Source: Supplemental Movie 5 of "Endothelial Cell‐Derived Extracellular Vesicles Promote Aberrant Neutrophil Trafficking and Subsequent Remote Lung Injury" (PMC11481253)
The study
The authors study neutrophils (PMNs) with the phenotype of reverse transendothelial migration (rTEM, return from tissue into the bloodstream) in septic patients and mice, and ask how they relate to lung injury and to vesicles released by endothelial cells.

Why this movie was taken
It belongs to a cell-transfer experiment. PMNs given an rTEM phenotype (high ICAM1) in vitro with TNF-α were stained with PE-conjugated anti-Ly6G antibody (red) and injected intravenously into normal mice; Movie 4 is the counterpart with normal PMNs. The lung microcirculation of the living, anaesthetised mouse is filmed by confocal intravital microscopy, with vessels labelled by FITC-dextran (green). Single panel. The stated interval is 30 s; the printed clock, apparently h:min:s, runs from 00:00:00 to 00:08:38 over 20 frames. Scale bar 25 µm. PMNs were counted 3 h after transfer; whether this clip is from that time is not stated.

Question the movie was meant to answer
Where are the transferred PMNs in the lung microcirculation, how many are there, and how do they behave over time?

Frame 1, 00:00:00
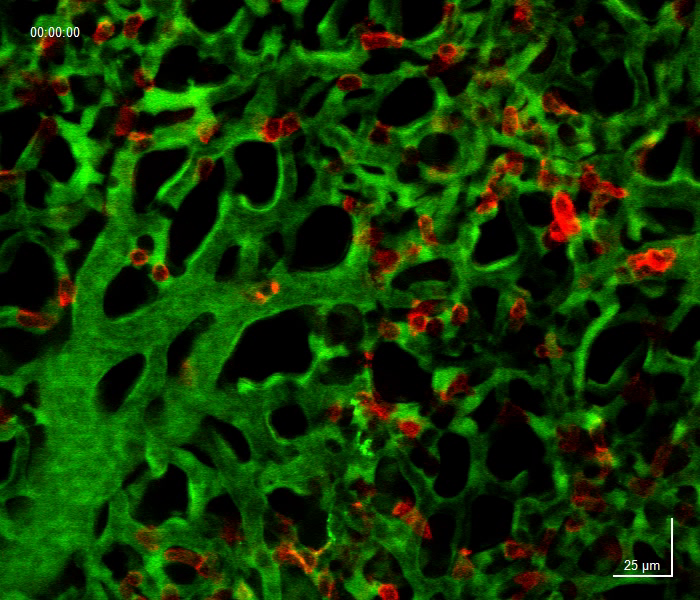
The lung's microcirculation carries blood from small arteries through a dense capillary mesh around the alveoli and on into venules. FITC-dextran marks the plasma here, filling a wide vessel, its branches and the fine network; the unlabelled gaps are probably mostly alveolar airspace, with some tissue between vessels. Many lung capillaries are known to be narrower than a neutrophil, so even resting PMNs must deform to pass and often pause, forming a marginated pool. TNF-α typically stiffens PMNs and increases their integrin adhesion, so the experiment asks whether transferred ICAM1-high, rTEM-like cells lodge in a normal lung, and for how long.

At the start, the PMNs are already abundant, with dozens carrying anti-Ly6G, often as a surface rim. They sit mainly in the capillary mesh, while the wide vessel's lumen is almost free of them, as expected if narrow segments hold them back. Some are rounded, others elongated as if moulded to a capillary, and several form tight groups, including two especially bright ones. The airspaces remain largely free of dextran, so there is no sign of gross plasma leakage. Sharp outlines suggest that many cells are slow or arrested, but one frame cannot separate firm adhesion, mechanical trapping and slow transit.

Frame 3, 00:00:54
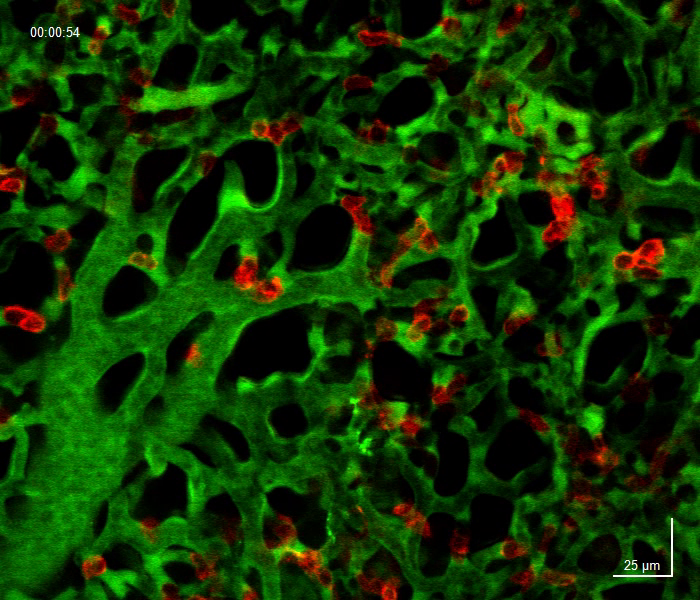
The transferred PMNs form a mixed population: many stay lodged for nearly a minute while others come and go, so the lung is holding cells and still exchanging them with flowing blood. Many capillary cells and both bright groups persist, supporting arrest or very slow movement, though the groups rearrange internally. Where a small side branch joins a limb of the wide vessel, several PMNs gather within 27 s and are still there at 54 s, some in the branch mouth and others against the vessel wall. Narrowness alone does not easily explain cells holding in this wider lumen, so adhesion to endothelium or to each other is likely. Nearby, one of two rounded PMNs leaves.

Dextran brightens in some small segments and dims in others. Red cells exclude dextran, so this probably reflects shifting red-cell content as flow is blocked or diverted, though breathing-related focus shifts could contribute. Labelled PMNs are not obviously needed: one limb of an airspace loop more than doubles in dextran by 27 s, yet it ends at a dextran-free gap with no labelled PMN in it. An unlabelled blood cell or a closed capillary could do the same. The airspaces remain dark, with no sign of gross leakage.

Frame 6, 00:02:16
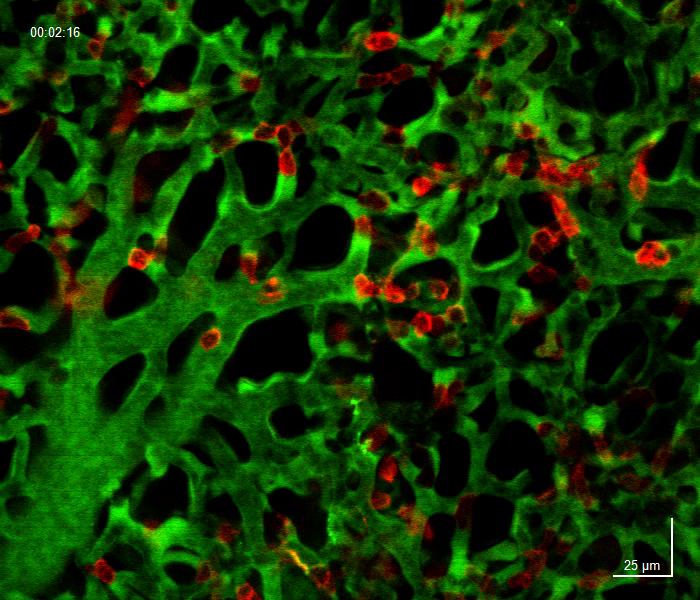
The transferred PMNs are remodelling their hold on the lung: some squeeze along capillaries while others gather or let go. From a chain above an airspace loop, one PMN enters an adjoining capillary by 01:21 and is still there at 02:16, elongated. Dextran brightens below it, probably because the cell acts as a leaky plug that holds back red cells more than plasma. The bright group farther along the network also draws out and partly separates, as expected for deformable cells.

PMNs build up where capillaries join the far end of the wide vessel's limb, beside one stretched into a thinning strand, perhaps a trailing tail. Yet the earlier branch-mouth group shrinks, so its attachment was partly reversible. A rounded PMN at the wide vessel's edge shifts roughly 10 µm in 82 s, compatible with crawling or emergence from a capillary.

Smeared Ly6G signal where another side branch meets the wide vessel may mark moving PMNs, but flow direction is unresolved. Airspaces still show no gross dextran leakage.

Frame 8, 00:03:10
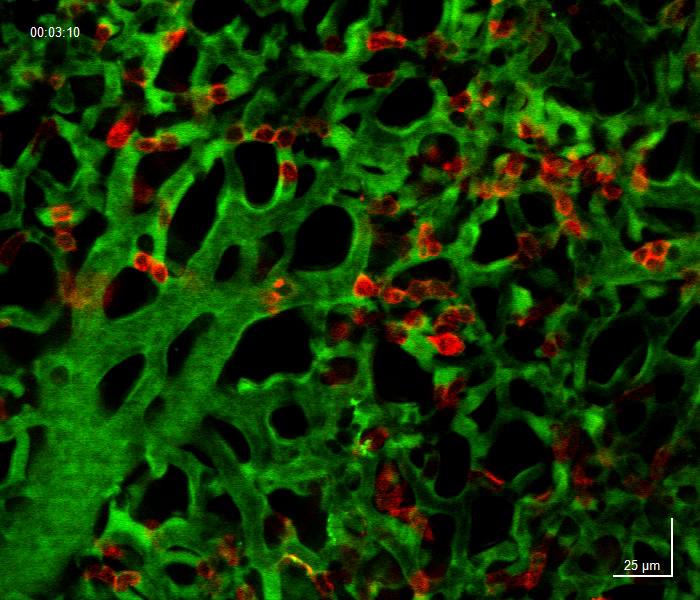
The PMNs keep trading places within the capillary mesh, and local plasma content changes alongside, though not always in step with them. A PMN lodged in the capillary beside a large airspace stays until 02:43 and has gone by 03:10. The dextran-rich stretch behind it falls to near the wide vessel's level, but it was already fading at 02:43 with the cell in place. Its neighbour in the airspace loop is still lodged and has moved deeper into its capillary, yet dextran below it also fades toward the wide vessel's level by 03:10. Both fit a leaky plug only loosely: the seal may vary, or flow may reach these segments by other routes.

Attachment elsewhere also varies. The rounded PMN at the wide vessel's edge vanishes within 27 s, probably swept off or out of focus, whereas the compact group in the far vessel limb holds together. The stretched PMN loses its strand, as expected if a trailing tail retracts. One small-vessel PMN appears to advance about 13 µm in 54 s, a pace that fits crawling better than free flow. New pairs form, and a bright, pointed PMN joins the capillary cluster.

The Ly6G smear at the side-branch junction has not moved, so out-of-focus lodged cells now seem at least as likely as moving PMNs.

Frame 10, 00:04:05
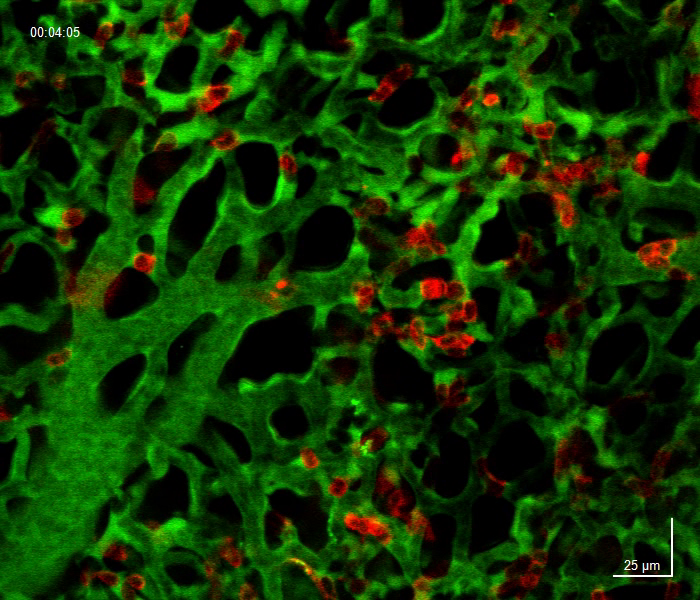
The PMNs now show stop-and-go passage: a capillary can hold a queue for a while, release it almost at once, then catch new cells. The chain above the airspace loop clears within 28 s, leaving dextran-filled plasma along its path. Release of a leading cell may have freed those behind it, though separate detachments are possible. Another PMN lodges at one end of this path by 04:05. The PMN beside it in the loop remains, so restraint differs even between adjoining segments. At 03:38 the stretch below it is no brighter than the wide vessel; by 04:05 the cell has backed up about 4 µm and the stretch is bright again. Its seal on the capillary therefore seems to vary with its position, although rerouted flow could do the same.

Around the neighbouring small airspace, PMNs clear one side, which refills with plasma, and are packed at the other by 04:05. Elsewhere, two PMNs appear in open capillaries by 03:38 and stay put, and a bright group joins below them by 04:05. Because dextran surrounds the two newcomers, adhesion could contribute alongside trapping. The compact group in the far vessel limb holds, changing shape. Airspaces show no gross dextran leakage.

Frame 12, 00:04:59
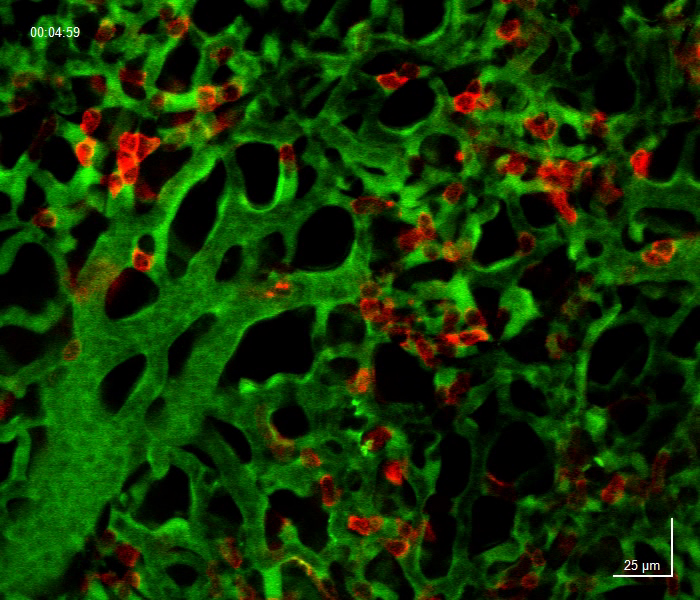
The PMNs now show how fast an open path can fill: one lodges by 04:32 where a side branch of the wide vessel meets the capillaries, and by 04:59 a tight group of several occupies that stretch, with two more in neighbouring capillaries. The first cell may have slowed those behind it or offered an adhesive surface. A clump arriving together is also possible, so this does not establish PMN-to-PMN adhesion.

Release continues elsewhere. The bright pair packed beside the small airspace has gone by 04:32, and plasma replaces it, while PMNs accumulate into a chain at the nearby vessel end. A PMN at the wide vessel's edge advances about 6 µm in 54 s while a neighbour stays almost still, which suits slow crawling on endothelium.

The two PMNs in open capillaries remain in place, one elongating, and the loop cell still caps its bright dextran stretch. Airspaces show no gross dextran leakage, so this local crowding has not visibly breached the barrier.

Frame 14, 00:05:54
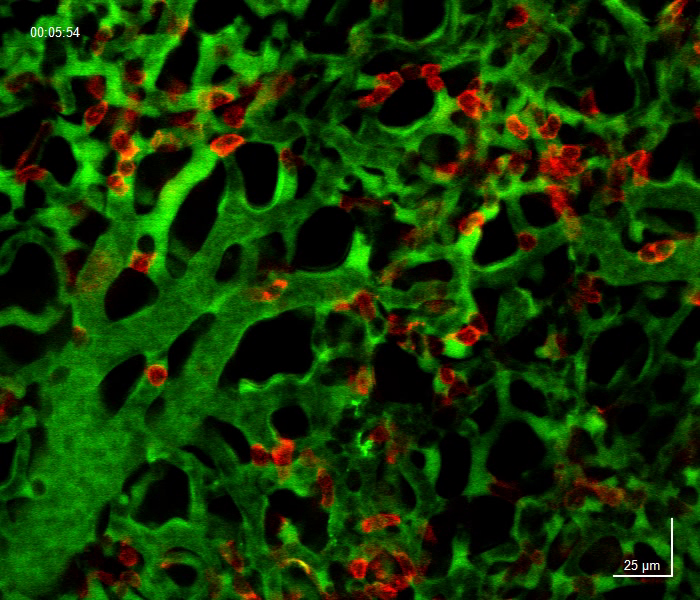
The lodging of a single PMN may now reset a whole branch, a useful but imperfect test of the leaky-plug idea. By 05:27 a PMN wedges across the capillary end of a side branch of the wide vessel. The branch brightens strongly with dextran by 05:54, between this new cell and a long-held PMN near its other end. That order suggests red cells are being excluded or cleared while plasma still enters. However, the branch had also brightened, less strongly, at 04:59 before this PMN lodged, so its red-cell content can change without that plug. At the far end of the wide vessel's limb, where PMNs crowd its mouth, dextran flares by 05:27, then retreats to a small pocket by 05:54, consistent with an obstruction that partly opened.

The tight group that filled so fast holds through 05:27, then thins to a short column, so it was not firmly fixed. Meanwhile PMNs line up along a large airspace, and a pair lodges beside a smaller one. Retention is therefore redistributed rather than lost. Airspaces show no gross dextran leakage.

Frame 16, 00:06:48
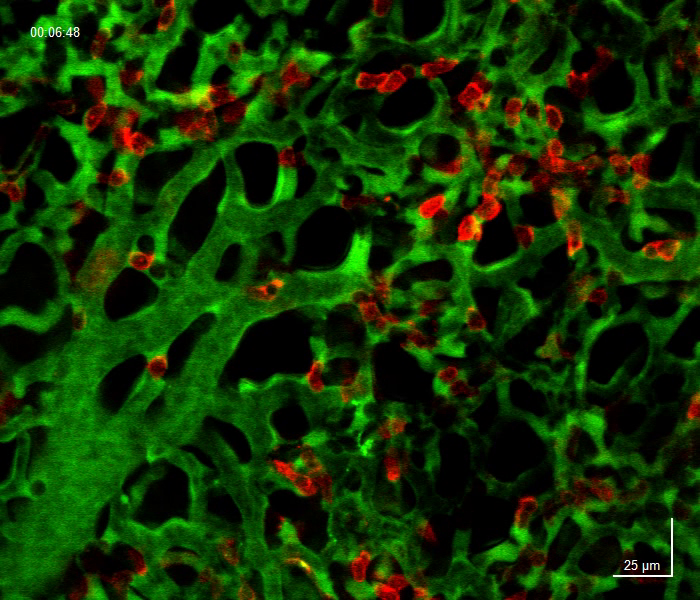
The leaky-plug idea gains support from a departure. The PMN wedged across the capillary end of the side branch has gone by 06:21, and within those 27 s dextran in the branch falls close to the level of the wide vessel. The long-held PMN at the other end remains, so the departed cell was probably what held back red cells. A second segment, beside a large airspace, is less clear. It stays bright through 06:21; by 06:48 the brighter of two PMNs at its lower end has left and only the lower half dims, while the part just beneath a growing chain of three PMNs stays bright. Plasma content there may follow both ends. The dextran pocket at the far limb of the wide vessel also stays bright, although a dextran-free gap separates it from the nearest labelled PMN beyond its closed end, so an unlabelled plug is possible.

The transferred PMNs are still swapping sites. The dense capillary cluster thins by 06:48, while an elongated PMN at the edge of the neighbouring wide vessel shifts about 5 µm, compatible with crawling. The loop cell still caps its bright stretch, marking more durable retention. Airspaces show no gross dextran leakage.

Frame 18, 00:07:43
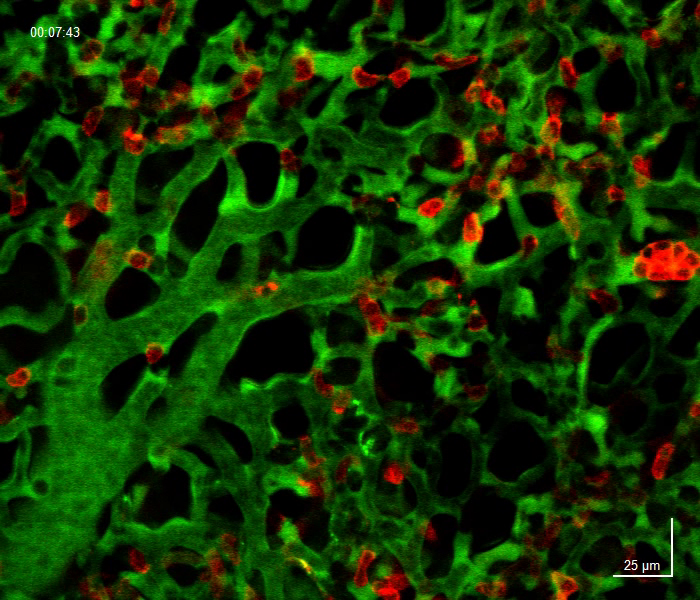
The transferred PMNs now block a larger vessel as a mass. At 07:16 only a small pair of bright PMNs, with little else, lies in the lumen of the vessel beyond the dense capillary cluster; by 07:43 a compact aggregate of about ten or more spans most of its width and at least 27 µm of its length, continuing out of the field. Dextran brightens beside it, as expected if the plug holds back red cells but lets plasma through, now on a larger scale than the single-cell plugs. Arrival within 27 s suggests a clump carried in by flow and caught there, perhaps on the resident pair, though rapid local build-up is possible. Cells this tightly packed in a wide lumen make PMN-to-PMN adhesion more likely. Unlabelled rounded areas within it could be cell interiors or trapped unlabelled blood cells.

Elsewhere, turnover continues. In the capillary mesh, a dim PMN beside a bright one leaves while another bright PMN elongates along an airspace. The loop cell still holds above bright dextran, and the opposite limb of the loop now brightens too, with only faint Ly6G signal at its upper end. Airspaces show no gross dextran leakage.

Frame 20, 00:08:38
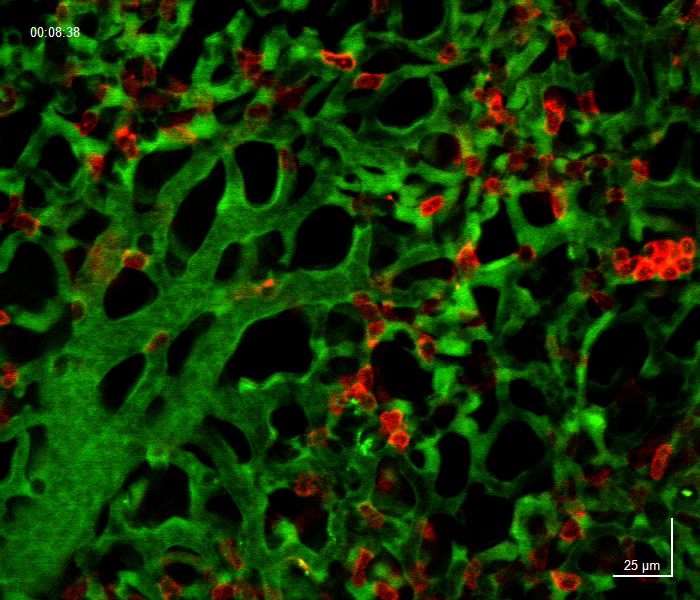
The largest PMN plug loosens without leaving. The aggregate stays compact through 08:10, then by 08:38 spreads along the vessel to about 35 µm, with individual cells easier to tell apart, and the dextran beside it dims. Its cells probably slid past one another and let red cells through again, so they hold together without being rigidly fixed.

The loop cell again limits the leaky-plug idea. It remains lodged, but the bright dextran stretch below it falls to less than half the wide vessel's level by 08:38, about as dim as before the cell arrived, as the cell looks narrower. The opposite limb of the loop, bright at 08:10, fades at the same time. The cell may no longer seal the capillary, or flow through the whole loop may have changed; presence alone therefore does not mean obstruction.

One PMN advances steadily about 12 µm in 55 s along an airspace edge, a pace that suits crawling. Around another airspace, PMNs arrive one or two at a time, then form a tight cluster. The normal lung thus keeps these PMNs through repeated, reversible lodging, still without gross dextran leakage; whether this exceeds normal PMN behaviour needs comparison with Movie 4.

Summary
Blood passes from wider vessels into a capillary mesh around airspaces, where Ly6G-labelled PMNs deform, lodge and release. Dozens were present from 00:00:00, mostly in capillaries, while the widest vessel's lumen stayed nearly free of them. Over 8 min 38 s the PMNs were repeatedly redistributed. One entered an airspace-loop capillary by 01:21, and a PMN was still lodged there at 08:38. A neighbouring chain cleared by 04:05, and another stretch filled by 04:59, then thinned by 05:54. Lodged PMNs sometimes behaved as leaky plugs: one side branch brightened strongly with dextran by 05:54 and dimmed by 06:21 once its PMN left, probably because red cells were held back while plasma entered. Dextran also rose and fell without such a plug, however. By 07:43 an aggregate of about ten or more filled most of a larger vessel, then loosened by 08:38. A few cells moved slowly enough to suit crawling. Narrow passages, adhesion and flow probably act together. No gross dextran leakage into airspaces appeared.

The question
The movie answers this partly. Location is clear: PMNs lie mainly in capillaries, branch mouths and along some vessel walls, with a late intravascular aggregate (00:00:00, 04:59, 08:38). Number is approximate: dozens per field throughout. Labelled area fluctuates upward, to about a third above the start at 05:54 and roughly 13% above it at 08:38; overlap and defocus prevent a reliable count. Behaviour is fairly clear: long retention, exchange, probable slow crawling and clustering (02:16–06:48, 07:43–08:38). Frames about 27 s apart miss fast transit and can join different cells into one apparent track. Movie 4, with normal PMNs at the same scale, shows only about eight to ten labelled cells per frame and roughly six to nine times less labelled area, with no large clusters. Yet several of those cells also stay in place for 6 min, and labelled area turns over at a similar rate between frames. The visible difference is therefore number and clustering more than individual dwell. One field each, with unknown cell dose and display settings, cannot show that the rTEM-like phenotype causes it. Reverse transmigration itself is not seen.

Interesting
1. The large aggregate forms where a small PMN group occupied the vessel in every frame from 00:00:00 to 07:16. Resident cells may seed capture. The co-location is clear; seeding is a guess, since a circulating clump could simply have caught there. Faster imaging, with ICAM1 or β2-integrin blockade, would test it.

2. Single PMNs may influence the red-cell content of a branch, but they are not its only control. Dextran surges lie near labelled PMNs more often than chance (about 69% within 4 µm, against 34% of random vessel sites), and one branch falls as its PMN leaves (05:54–06:21). Yet that branch also brightened at 04:59 with no PMN at its end, the loop stretch faded at 03:38 and 08:38 with its cell still lodged, and Movie 4 shows surges far from its few labelled PMNs. Confidence in plugging is modest. Labelled red cells, labelled host leukocytes and line-scan velocity would separate plugging from rerouted flow, unlabelled plugs and focus shifts.

3. Retention varies greatly between adjoining capillaries: the loop position stays occupied for over seven minutes while its neighbours clear by 04:05. This could reflect PMN stiffness, ICAM1 level or local endothelium. The difference is clear, its cause unknown. Per-cell ICAM1 labelling, capillary diameters and stiffness measurements would help, with a second pre-transfer dye to exclude host PMNs labelled by carried-over antibody.

